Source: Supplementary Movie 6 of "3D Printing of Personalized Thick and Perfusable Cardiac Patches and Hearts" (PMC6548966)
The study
The authors turn decellularized omentum (fatty tissue) into a hydrogel, mix it with cardiac cells as a printing ink, and 3D-print cardiac patches together with a second ink of blood vessel-forming cells. They then examine the structure and function of the printed tissue.

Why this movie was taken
It is part of the functional tests of the printed patches in culture and gives a wide, low-magnification view. The patch was loaded with the calcium dye fluo-4 AM (green, brighter when calcium inside cells rises) and filmed on an inverted fluorescence microscope. The cardiac cells are either neonatal rat cells or cardiomyocytes derived from human induced pluripotent stem cells; which is not stated for this movie. Single panel. Acquisition was at 100 frames per second according to the methods; the real interval between the frames of this file is not stated and no clock is printed. Scale bar 500 µm.

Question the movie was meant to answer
Does the calcium signal in the printed patch change over time, and if so, where and how is the change distributed across the tissue?

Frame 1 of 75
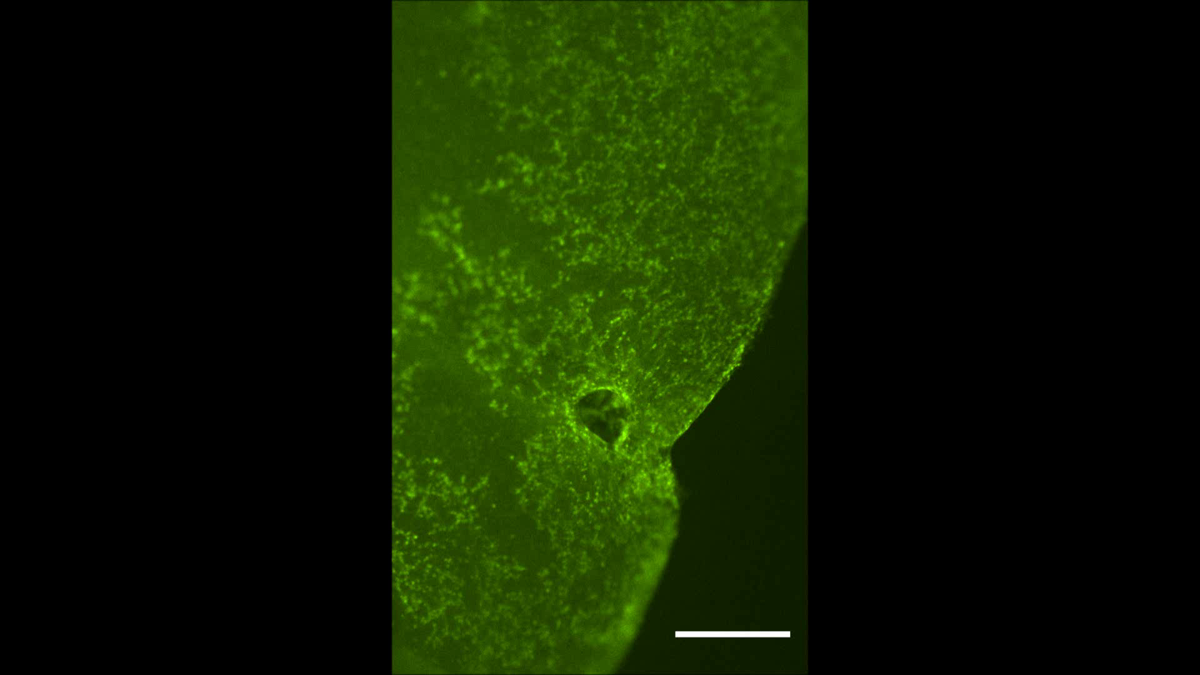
The printed patch is a sheet of cardiac cells held in omentum-derived hydrogel, and the movie tests whether those cells are excitable and coupled. In working cardiomyocytes, an action potential opens L-type calcium channels, and the entering calcium triggers a larger release from the sarcoplasmic reticulum through ryanodine receptors. This activates the myofilaments before SERCA and the sodium-calcium exchanger clear it. Fluo-4 would report each cycle as a rise and fall in brightness. Gap junctions can carry excitation between cells, so coupled tissue should flash together or as a travelling wave, whereas isolated islands would flicker independently.

At this moment the dye-loaded cells appear as many small bright points, joined into branching clusters and separated by dimmer, cell-poor gel, so any conduction may have to follow these cellular bridges. Cells are concentrated around an opening roughly 200-250 µm across and along part of the free edge, where some line up in rows; probably the cells have pulled on and compacted the gel there. Whether the opening is a printed channel or a gap in the gel is unclear. The modest, widespread signal could be resting calcium, but one frame cannot separate calcium level from cell density, dye loading or tissue thickness.

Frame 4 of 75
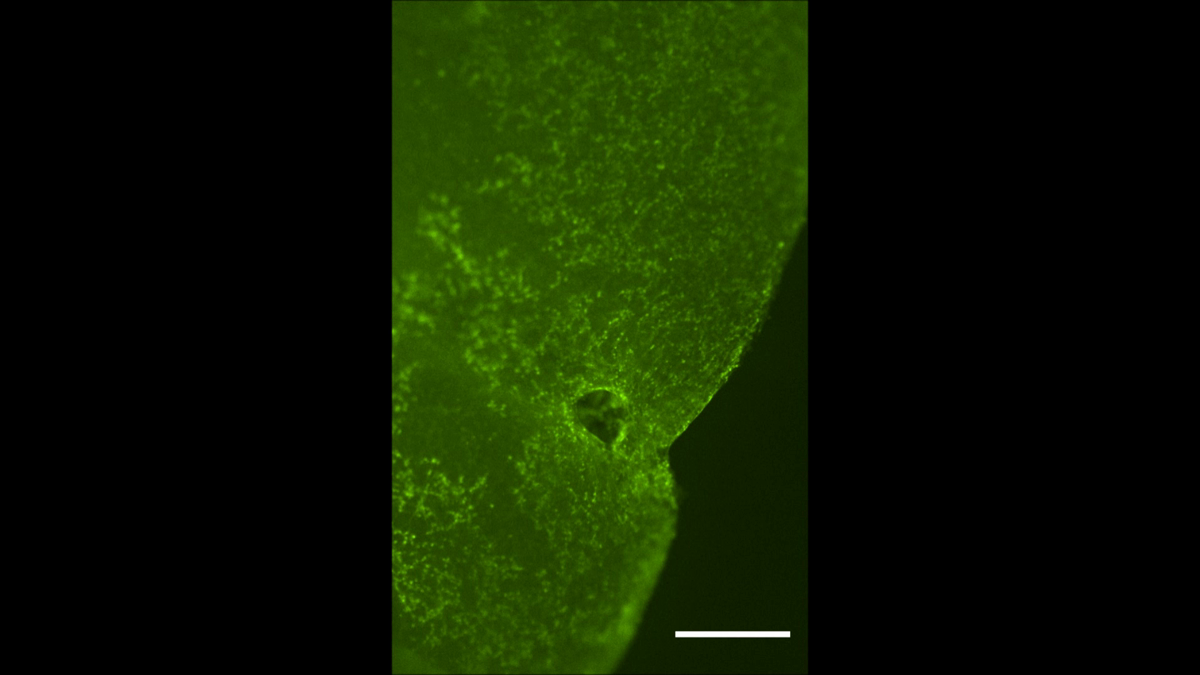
The patch is in the falling phase of a calcium transient, and its upper sheet is already relaxing from the contraction that transient drove. Fluo-4 brightness drops over successive frames across much of the sheet, most clearly in the cell-rich region between the opening and the upper free edge. The cell clusters farthest from that edge, lower in the patch, dim less. This suggests that many cells are clearing calcium together through SERCA and the sodium-calcium exchanger, with some regional difference in timing or amplitude. No wavefront is visible, so an origin or direction of spread cannot be assigned.

The cells of the upper sheet move apart, so that this region regains about 1% of its area, while the tissue beyond the opening holds its dimensions. The free edge at the notch moves inward by about 10 µm, but the opening and the interior cells shift with it. The notch is therefore being carried by the sheet as the upper part lengthens, not shortening on its own. The earlier suggestion of resting calcium in frame 1 now looks unlikely for the dimming regions, where calcium was probably still elevated.

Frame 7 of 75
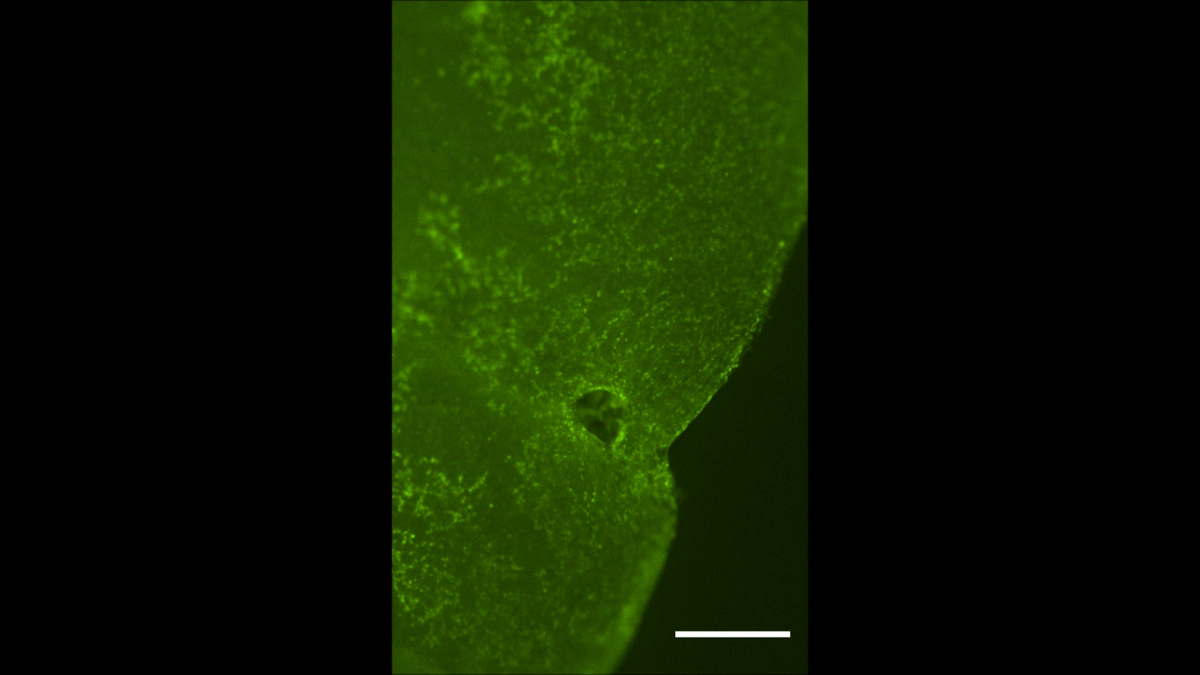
A new calcium transient is starting at the far upper end of the patch while the rest of the tissue is still clearing calcium from the last one. Fluo-4 first brightens in clusters at the upper limit of the view, then in neighbouring clusters deeper in the sheet, so the active front advances roughly 300 µm between the last two frames toward the opening. This ordered recruitment fits action potentials passing between coupled cardiomyocytes, each triggering its own sarcoplasmic reticulum release. The source probably lies beyond the field, and the speed cannot be given without the frame interval.

The cells around the opening and the lower clusters continue to dim. The lower clusters, which lagged earlier, now fade too, suggesting that they were activated later in the previous beat rather than responding more weakly. The new rise also shows that bleaching alone cannot explain the brightness changes. The notch barely moves, so this front has not yet produced visible shortening there.

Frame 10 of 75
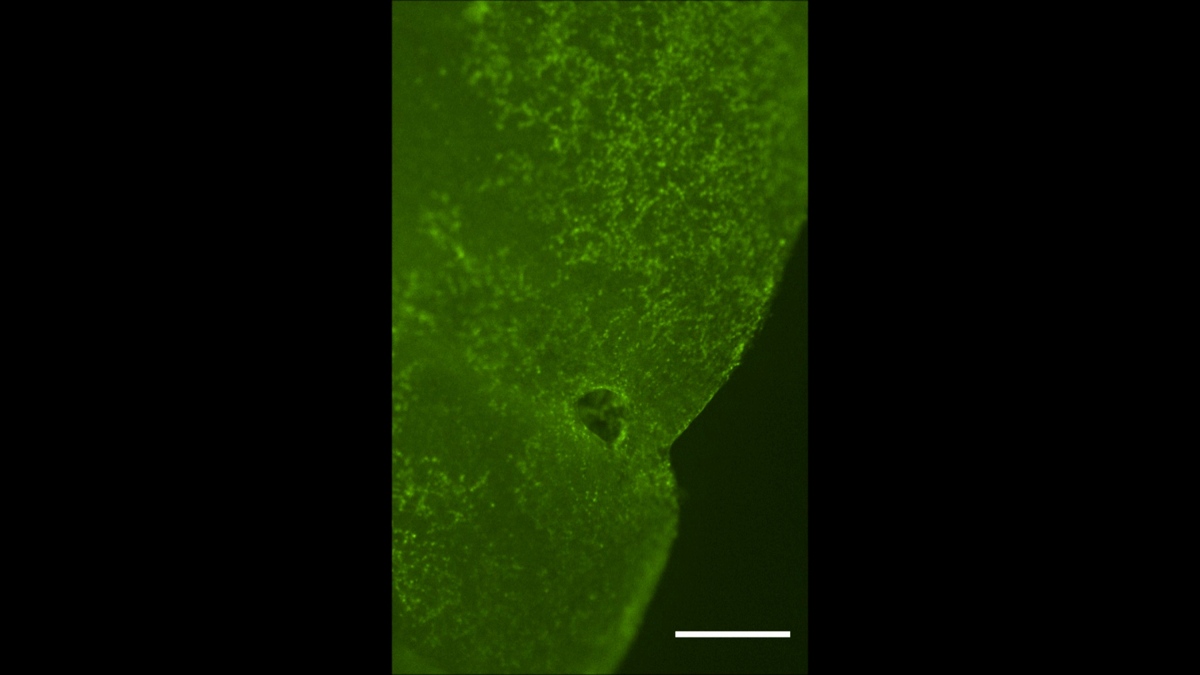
A propagating calcium transient has now swept through the upper patch, as cells that had just cleared calcium are recruited again, and the recruited tissue is starting to contract. Fluo-4 rises first in the upper interior, then in clusters toward the free edge, and finally down the cell-rich edge to within about 300 µm of the opening. The front covers roughly 300-500 µm per frame, while cells already reached stay bright, so calcium rises faster than it is cleared. Such ordered spread fits action potentials passed through gap junctions; calcium diffusing between cells is typically much slower.

The front is uneven. Clusters in the deeper interior at the same level as activated edge tissue, the opening's rim and the lower clusters remain dim or keep fading. Cell-poor gel probably delays conduction to the interior clusters.

The upper sheet loses about 1% of its area and moves several micrometres toward the end where the wave entered, while the still inactive tissue beyond the opening lengthens slightly. The notch, the opening and the interior cells shift outward together by about 7 µm. That shift therefore probably combines pull from the newly shortening tissue with relaxation lower down.

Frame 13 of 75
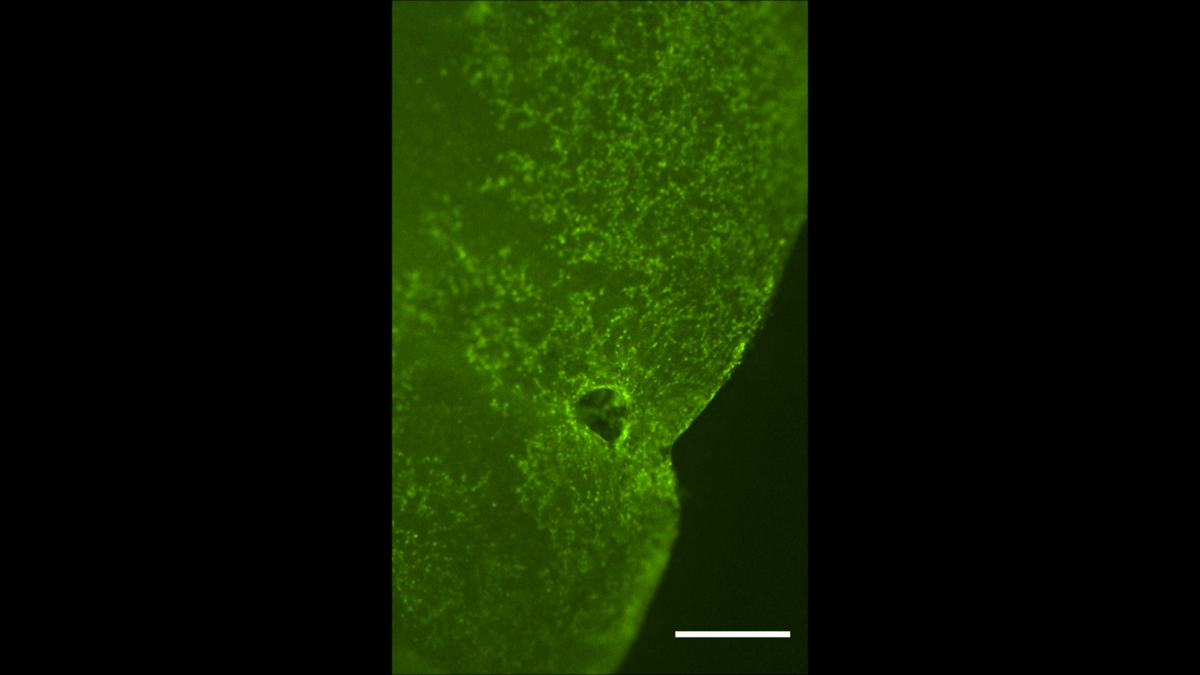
The calcium transient now passes around the opening and reaches the tissue beyond it, so the opening does not block conduction, while the upper sheet reaches nearly its full contraction. Fluo-4 rises first in cells above the opening, then around its rim and by the notch, and finally in clusters below. Cells on both sides of the opening brighten, so excitation could travel through the narrow bridge to the free edge, along the inner side, or both; the frames do not settle the route.

The interior clusters nearest the dense sheet, which stayed dim earlier, are now recruited, supporting late activation, probably over sparser or less direct cell connections, rather than failure to respond. The far lower clusters still fade, completing recovery from the previous beat.

The upper sheet loses about another 1% of its area after its calcium has already levelled off, as expected because force lags calcium in heart muscle (PMC10884022). The tissue beyond the opening, where calcium has only just risen, has not yet begun to shorten appreciably. The notch, opening and interior cells meanwhile move outward together by about 7 µm, so this motion is transmitted through the sheet and not produced at the notch.

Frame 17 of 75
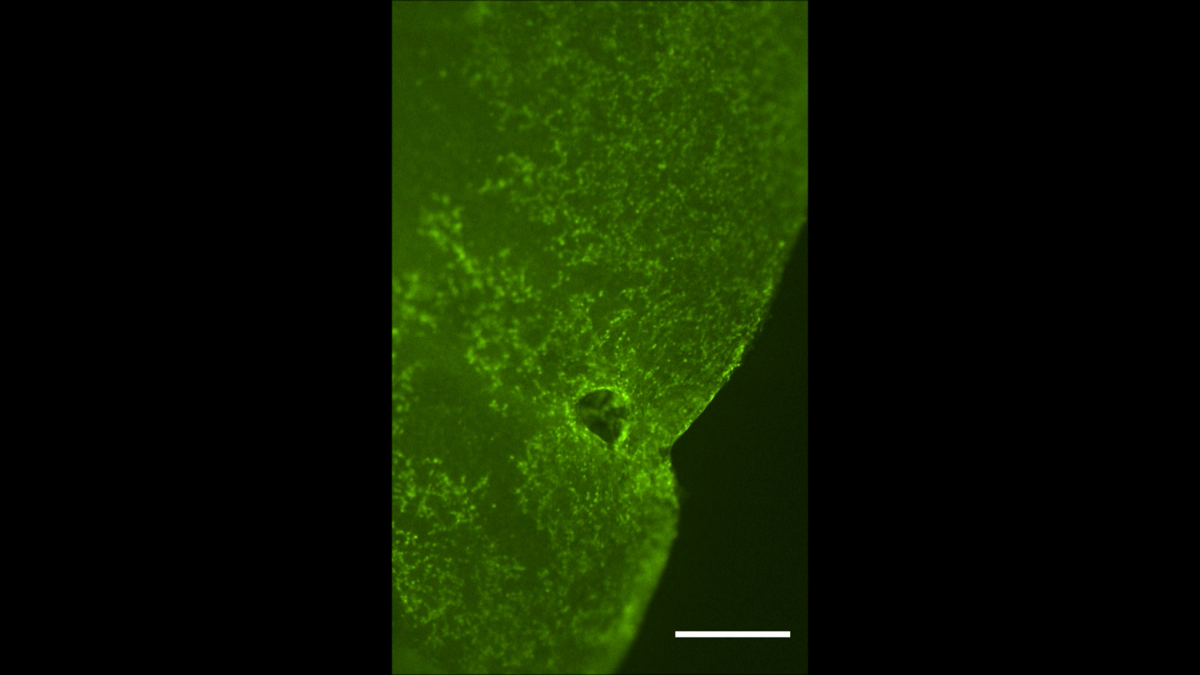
The calcium transient reaches the lower clusters far from the free edge while the upper patch, activated first, has begun to recover. Fluo-4 rises first in the sparser cells that face the opening and then, over about two frames, in the clusters deeper in the interior; clusters in the deep interior beside the dense sheet also brighten further. These lower cells had only just finished recovering, so they are late members of the same beat, as they were in the previous one; the repeated delay points to a consistent activation order rather than random firing.

Upper cells dim gradually over all four steps, whereas the rise took only a frame or two locally. This fits fast sarcoplasmic reticulum release followed by slower removal, probably by SERCA and the sodium-calcium exchanger. Recovery follows activation order: the opening's rim still holds high calcium. The order within the lower tissue suggests that excitation arrives there from the tissue just past the opening.

Contraction follows the same order. The tissue beyond the opening, now high in calcium, shortens and loses about 1% of its area, and the lower clusters begin to shorten, while the upper sheet starts to lengthen again. The notch moves little because these opposing changes largely balance there.

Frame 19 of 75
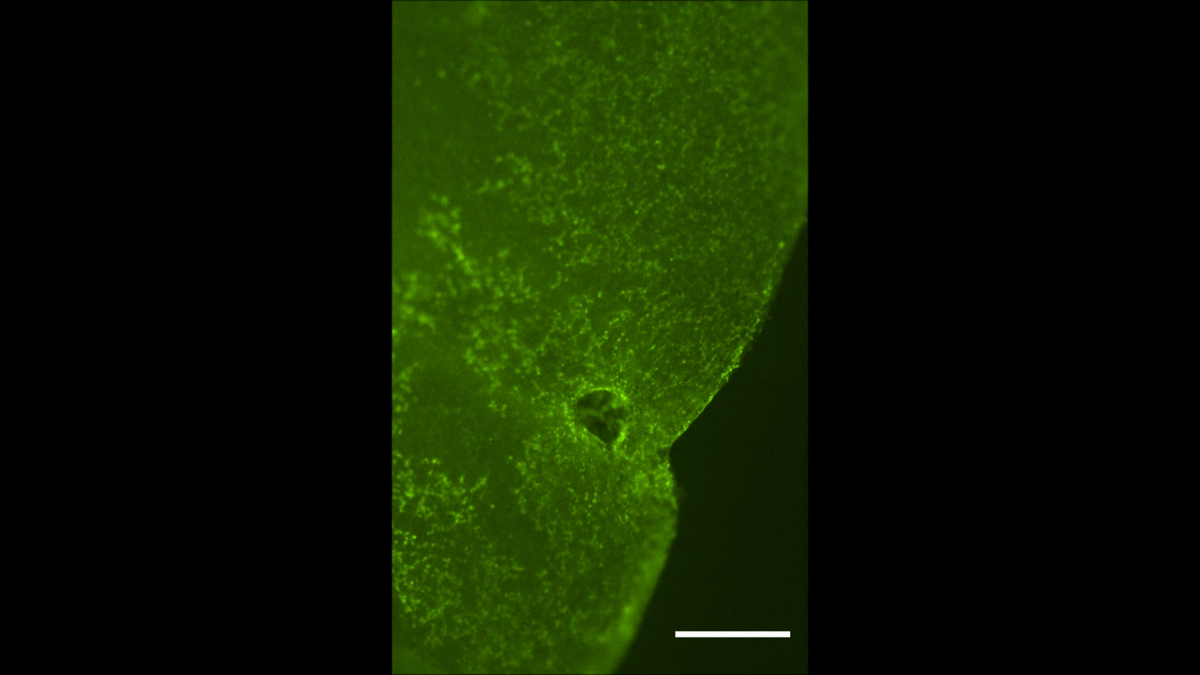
Calcium removal now dominates in the upper and middle patch, while the late-activated lower clusters still hold high calcium. Fluo-4 dims further in the upper sheet, then along the cell-rich free edge and around the opening's rim, which was still bright two frames ago. The clusters far from the free edge stay bright with little change, near their peak. Recovery is therefore following the order of activation, as expected if each cell starts clearing calcium after its own release, probably through SERCA and the sodium-calcium exchanger.

Relaxation follows the same sequence. The upper sheet regains about 1% of its area as its calcium falls, while the tissue beyond the opening and the lower clusters are at their shortest, about two frames after their calcium peaked. The notch moves inward again by about 6 µm, together with the opening and the interior cells, as it did during the previous decline. Its return at the same phase fits the sheet being drawn inward as the upper part lets go and the lower part holds tension, more than independent drift.

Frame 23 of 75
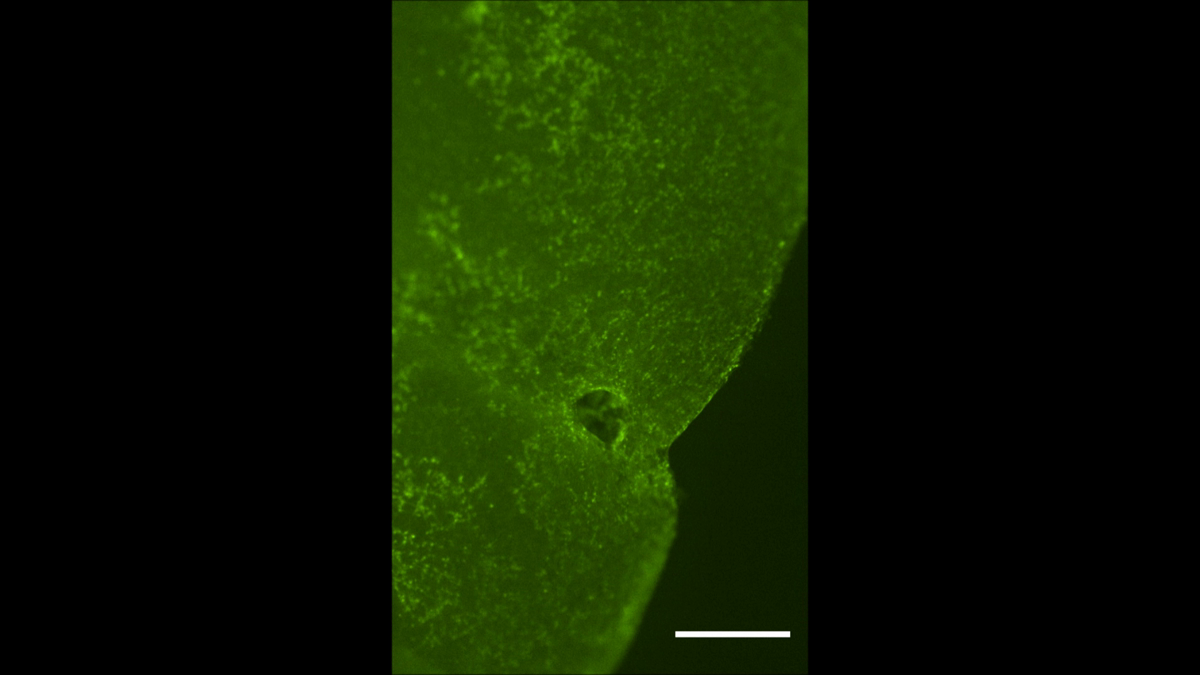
A new beat is entering from the upper end of the patch while the lower tissue is still removing calcium from the last one. Fluo-4 rises first in clusters at the upper limit of the view, then spreads into the upper interior, reaching roughly 600 µm into the field; cells nearer the free edge at that level have not yet brightened. The previous beat entered at this same place and in this same interior-first order about 15-16 frames earlier, so the patch is probably driven by one repeating source beyond the field, either spontaneous or paced.

The opening's rim, the tissue below it and the far lower clusters dim, the last of these while the next front is already advancing. Crossing the patch took the previous wave about 9 frames of this interval, which suggests slow conduction through sparse cell connections; in neonatal rat heart cell layers, non-conducting cells slow the wave and force it along branching networks of cardiomyocytes (PMC6438583).

The upper sheet has regained almost all the area it lost in the last beat, and the tissue beyond the opening is now lengthening too. The notch shifts a few micrometres further inward with the whole lower sheet, so its position follows the balance of tension across the patch, not local relaxation alone.

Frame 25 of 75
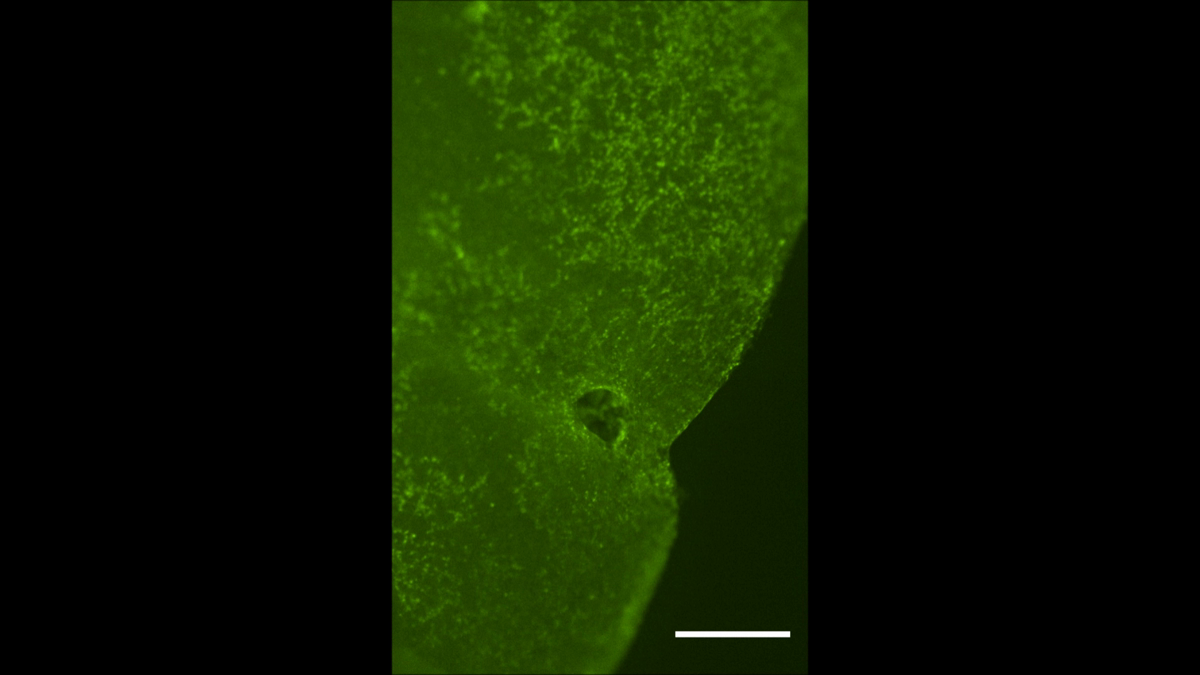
The new beat is spreading through the upper patch by the same route as the last one, and this tissue is beginning to contract. Fluo-4 brightens in successive cell groups: first the upper interior sheet, then tissue toward the free edge, and now down the cell-rich edge to about 250-300 µm from the opening. The front advances roughly 300 µm or more per frame. About 15 frames ago the previous front was in nearly this position, so both path and timing repeat. That fits a stable conduction pathway through gap-junction-coupled cardiomyocytes, with their sarcoplasmic reticulum able to release calcium again.

The deep interior clusters at this level stay dim again, so their late recruitment is probably built into the tissue, perhaps through sparse connections. The opening's rim has not yet been recruited, and the far lower clusters keep clearing calcium from the last beat.

The upper sheet loses about 1% of its area and draws the tissue several micrometres toward the end where the wave entered. The notch and opening are carried the same way and about 4 µm outward while calcium near them is still low, so pull from the contracting upper sheet explains this shift better than events at the notch.

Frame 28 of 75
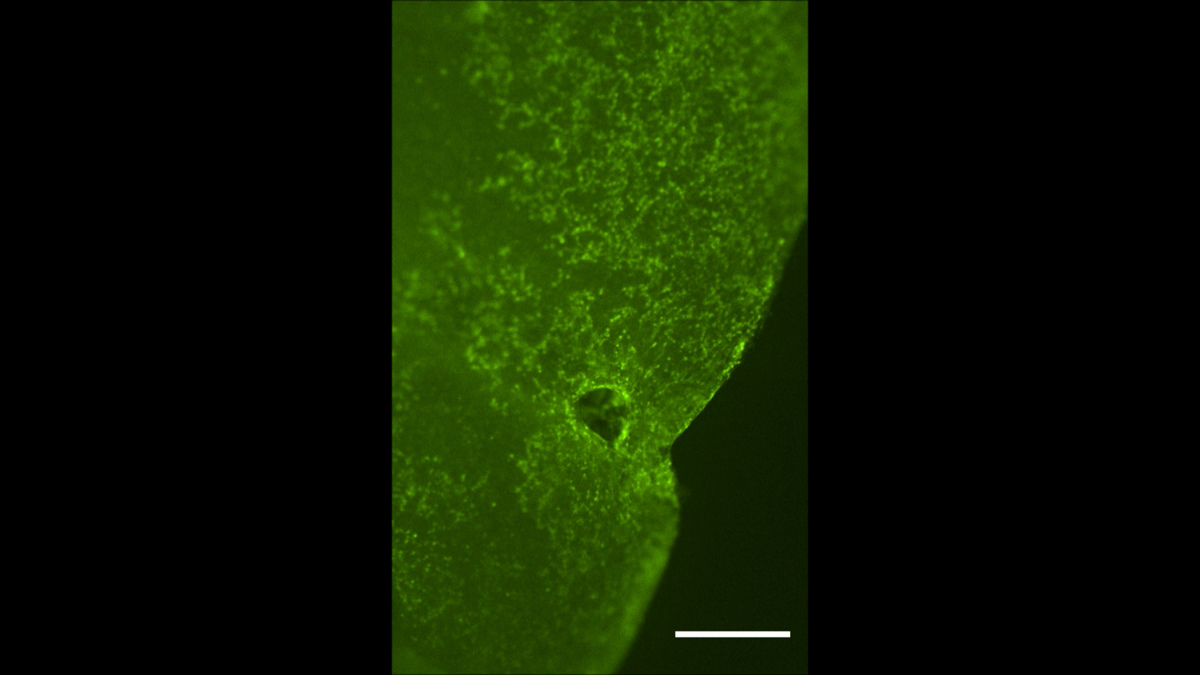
The second wave now passes the opening, again recruiting tissue on both sides of it, while the upper sheet approaches full contraction. Fluo-4 rises first along the cell-rich free edge, then in interior clusters and cells just above the opening. In the last step it brightens strongly around the rim, in the bridge to the notch and in tissue up to about 350 µm beyond. Both sides rise within the same step, so the route past the opening remains unresolved. The tissue was at this stage about 15 frames ago, which supports a regular rhythm with a fixed activation order, whether spontaneous or paced. The interior clusters are again recruited late, as expected from delayed conduction.

The far lower clusters keep clearing calcium, while the upper patch remains mostly bright.

The upper sheet loses more than 1% further area, as it did at this stage of the first wave, while tissue around and beyond the opening has not yet shortened. The notch and opening shift outward together by roughly 6-7 µm, with little change in the bridge between them. Pull from the contracting sheet is the likelier cause, since the bridge itself does not shorten.

